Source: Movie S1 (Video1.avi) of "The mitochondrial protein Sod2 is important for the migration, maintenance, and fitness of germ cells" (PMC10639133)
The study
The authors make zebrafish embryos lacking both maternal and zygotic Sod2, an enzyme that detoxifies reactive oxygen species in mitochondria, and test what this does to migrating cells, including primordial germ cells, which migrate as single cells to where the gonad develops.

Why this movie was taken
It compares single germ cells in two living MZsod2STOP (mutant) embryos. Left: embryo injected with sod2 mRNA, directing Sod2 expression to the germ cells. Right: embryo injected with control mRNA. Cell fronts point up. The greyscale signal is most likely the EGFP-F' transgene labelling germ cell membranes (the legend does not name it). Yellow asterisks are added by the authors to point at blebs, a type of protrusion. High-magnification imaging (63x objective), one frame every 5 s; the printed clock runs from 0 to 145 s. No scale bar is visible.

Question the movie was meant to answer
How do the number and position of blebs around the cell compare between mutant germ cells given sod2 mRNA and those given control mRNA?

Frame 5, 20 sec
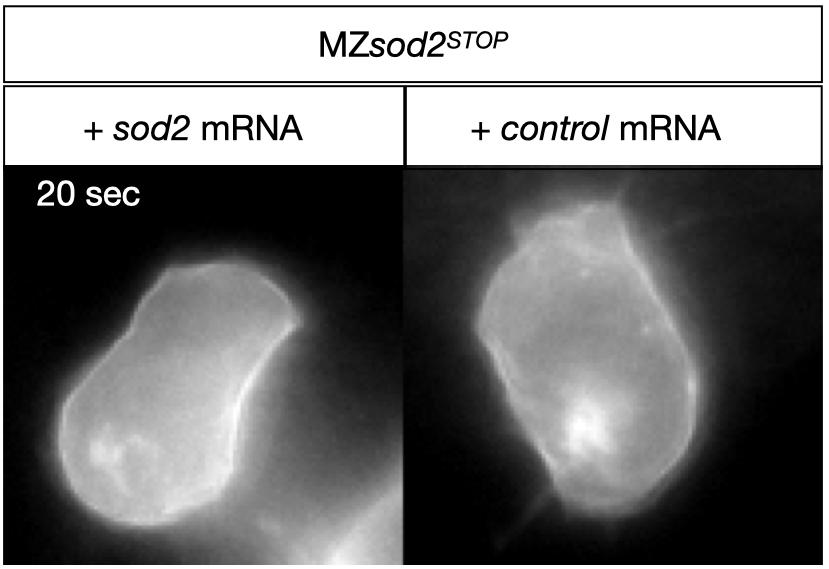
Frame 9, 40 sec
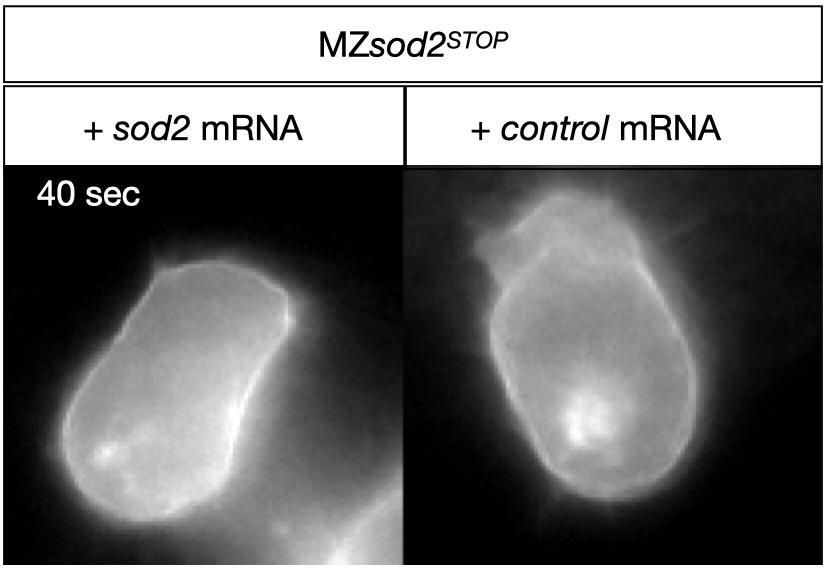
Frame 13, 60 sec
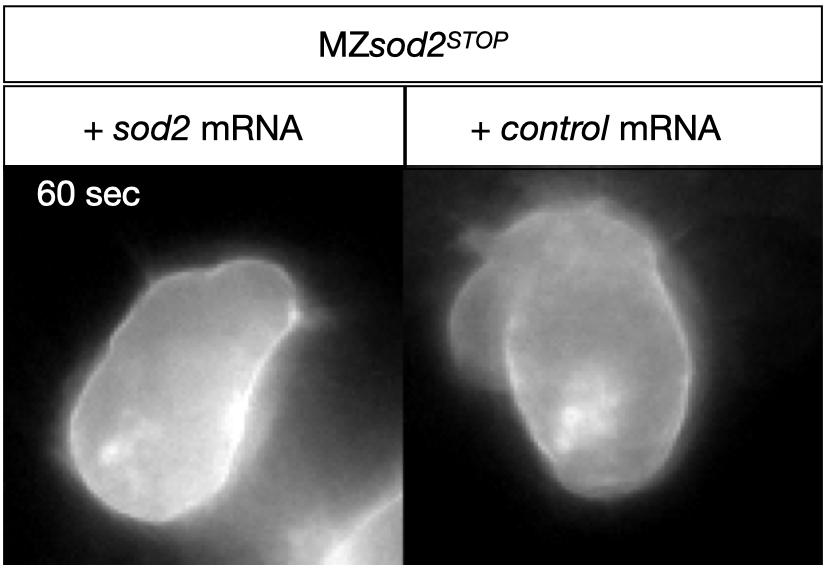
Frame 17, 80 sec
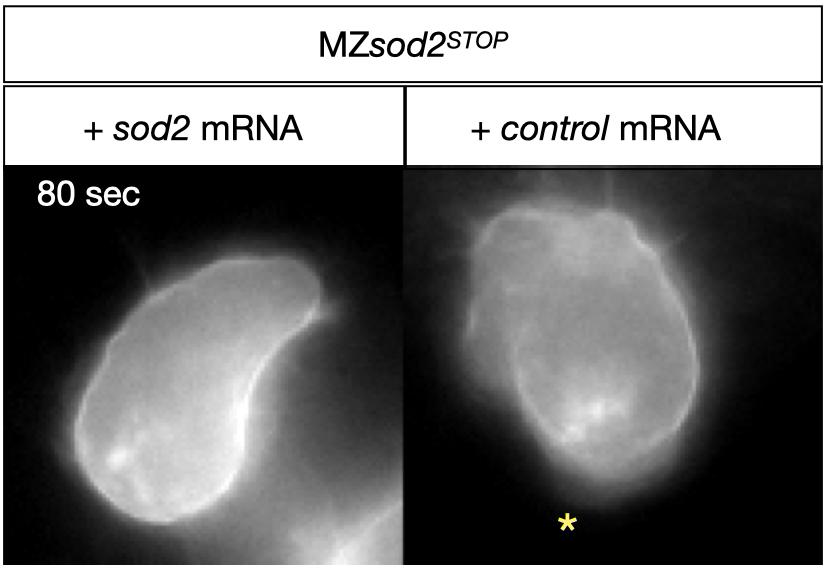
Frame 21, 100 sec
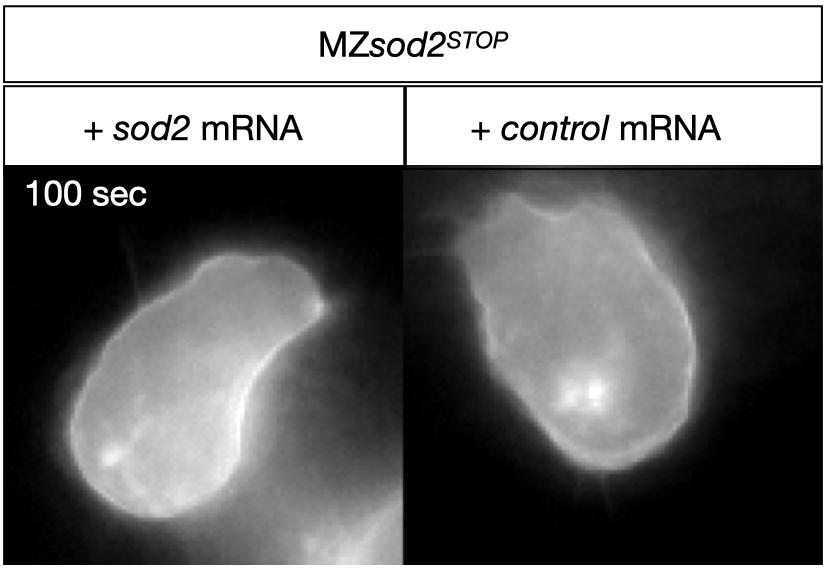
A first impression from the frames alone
Front blebs alternate between the two sides of the leading end, with about 30-40 s between events. Seen: four front bulges appear on opposite sides in turn: the shoulder away from the threaded corner at about 10-20 s, the opposite corner at 50-60 s, the first shoulder again at 90-110 s, and the threaded corner at 130-145 s. Onsets are roughly 30-40 s apart. The notes list these bulges but not the alternation or its spacing. Inference: after a bleb is taken in, fresh cortex may make that side temporarily harder to detach, so pressure escapes on the other side. This would be a left-right stepping rhythm inside a confined front, keeping the mean direction straight. Three intervals in one cell could be chance.

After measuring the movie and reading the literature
Germ cell bulges show no proven left-right rhythm
In one migrating zebrafish germ cell, outline tracking shows that both front corners bulge, but the fastest bulges come mostly from one corner, including a large one the first reader missed, and the order of sides is no more alternating than chance would give.

The first reader saw front bulges of the rescued germ cell appear on opposite sides in turn, every 30-40 s, and proposed that fresh cortex sends the next bleb to the other side. The claim needs three tests: are the bulges real, is their order more alternating than chance, and does cortex explain it? The first passes, the second comes out null, and the third cannot be run because no cortex marker is imaged.

Bulges are real on both sides. I measured how far the outline moved out at each step, at three brightness thresholds, and checked it in frame overlays. The shoulder grows at 0-10 s (4-5 px), the threaded corner at 40-50 s (6-8 px), and the same corner again at 65-80 s (10-12 px, the largest step). The reader missed that step, and the shoulder moves no more than 2.2 px between 50 and 80 s. The shoulder bulge put at 90-110 s occurs at 110-115 s (about 5 px). The corner follows at 125-130 s (9 px), a step nearer the middle at 135-140 s, and the shoulder at 140-145 s (7-9 px).

The order is the weak point. Grouped into episodes, it reads left, right, right, right, left, right, left: 3.5 of 6 possible switches. Sliding one side's record in time gives at least as many switches in 54-61% of cases, and left and right growth are uncorrelated. A simpler count gave p down to 0.002 at low thresholds, but it read simultaneous growth on both sides as switching, so I do not trust it. The late shoulder-corner-shoulder sequence does favour the reader. Seven episodes in one cell cannot exclude a weak rule. None of the three other cells showed clear alternation, but they had few or central events.

The spacing is irregular, and its mean fits the roughly 1.75 blebs per minute already plotted in Figure 4A. The paper scores blebs by front and back halves and says nothing of left-right order in the Results and Methods I read.

The nearest known work measured angles between consecutive blebs in these same cells and found most within 0-40 degrees, which agrees with repeats at one corner. Alternation is established for Dictyostelium pseudopods, where recent cortex is modelled as more excitable, not less.

Seen: two-sided bulging, a corner that fires again within about 30 s, irregular gaps. Untested: why a site is chosen. I withdraw my earlier view that the early shoulder bulge was near noise. The alternation, as stated, does not hold for this one cell; I extend that to no other cells.

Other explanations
1. Real alternation because the last bleb site is strengthened. For: late shoulder-corner-shoulder sequence; early left then right at 40 s. Against: corner re-fires within about 30 s; order test null. About 6%.
2. Clustering at one site (positive memory). For: corner repeats; published 0-40 deg angles. Against: the shoulder fires too, and the shift test does not show clustering either. About 40%, compatible with the best explanation.
3. Independent sides, no memory. For: shift-null fractions near one half. Against: nothing here excludes it. About 40%, also compatible.
4. One protrusion rocking through focus. For: single plane, blurred bright neighbour at right. Against: sharp edge steps that leave lasting advance; simultaneous growth on both sides in 7-9 of 29 frames. About 10%; not testable without depth.
5. Stage or registration jitter. Against: smooth rear shift, local steps. About 1%.

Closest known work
Nearest opened: PMC7588466: angles between consecutive blebs in zebrafish germ cells at 0.5 s steps; mostly 0-40 deg in controls, broader without E-cadherin. Same cells, same quantity; no signed left-right order in the passages read. Left as new after it: nothing established, only the untested question of signed order.
PMC3310873 (opened): Dictyostelium pseudopods alternate right-left; model memory makes recent cortex MORE excitable, opposite to the reader's idea; pseudopods, not blebs.
PMC9337749 (opened): review; re-formed cortex can contract to give a consecutive bleb, and one bleb can lower others globally.
PMC5010735 (opened): mesendoderm cells alternate protrusion types, not sides.
PMC10110502 (opened): bleb frequency by tissue; no side ordering in passages read.
PMC2668753, PMC2920832 (not opened, abstracts): ordered right-left pseudopods. PMC5532237 (not opened): blebs at concave regions.

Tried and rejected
Radial edge with 3 thresholds and 2 centres: main events persist; threshold 115 splits the 70-80 s event and adds 90-95 s events in right-hand haze. Steepest-gradient edge below 25 deg: too noisy. Curvature notch: jumps. Convex-hull notch in a check: failed, returned a constant, discarded; redone in a check. Naive switch counts: p 0.002-0.02 at low thresholds, 0.25-0.77 at 5 px; rejected because two-sided frames were ordered as left-right switches, replaced by episode order with ties and a time-shift null. My earlier statements that the early shoulder bulge is near noise and that 140-145 s is the only fast shoulder event are withdrawn. The control, DMSO and neomycin cells gave too few or too central events.

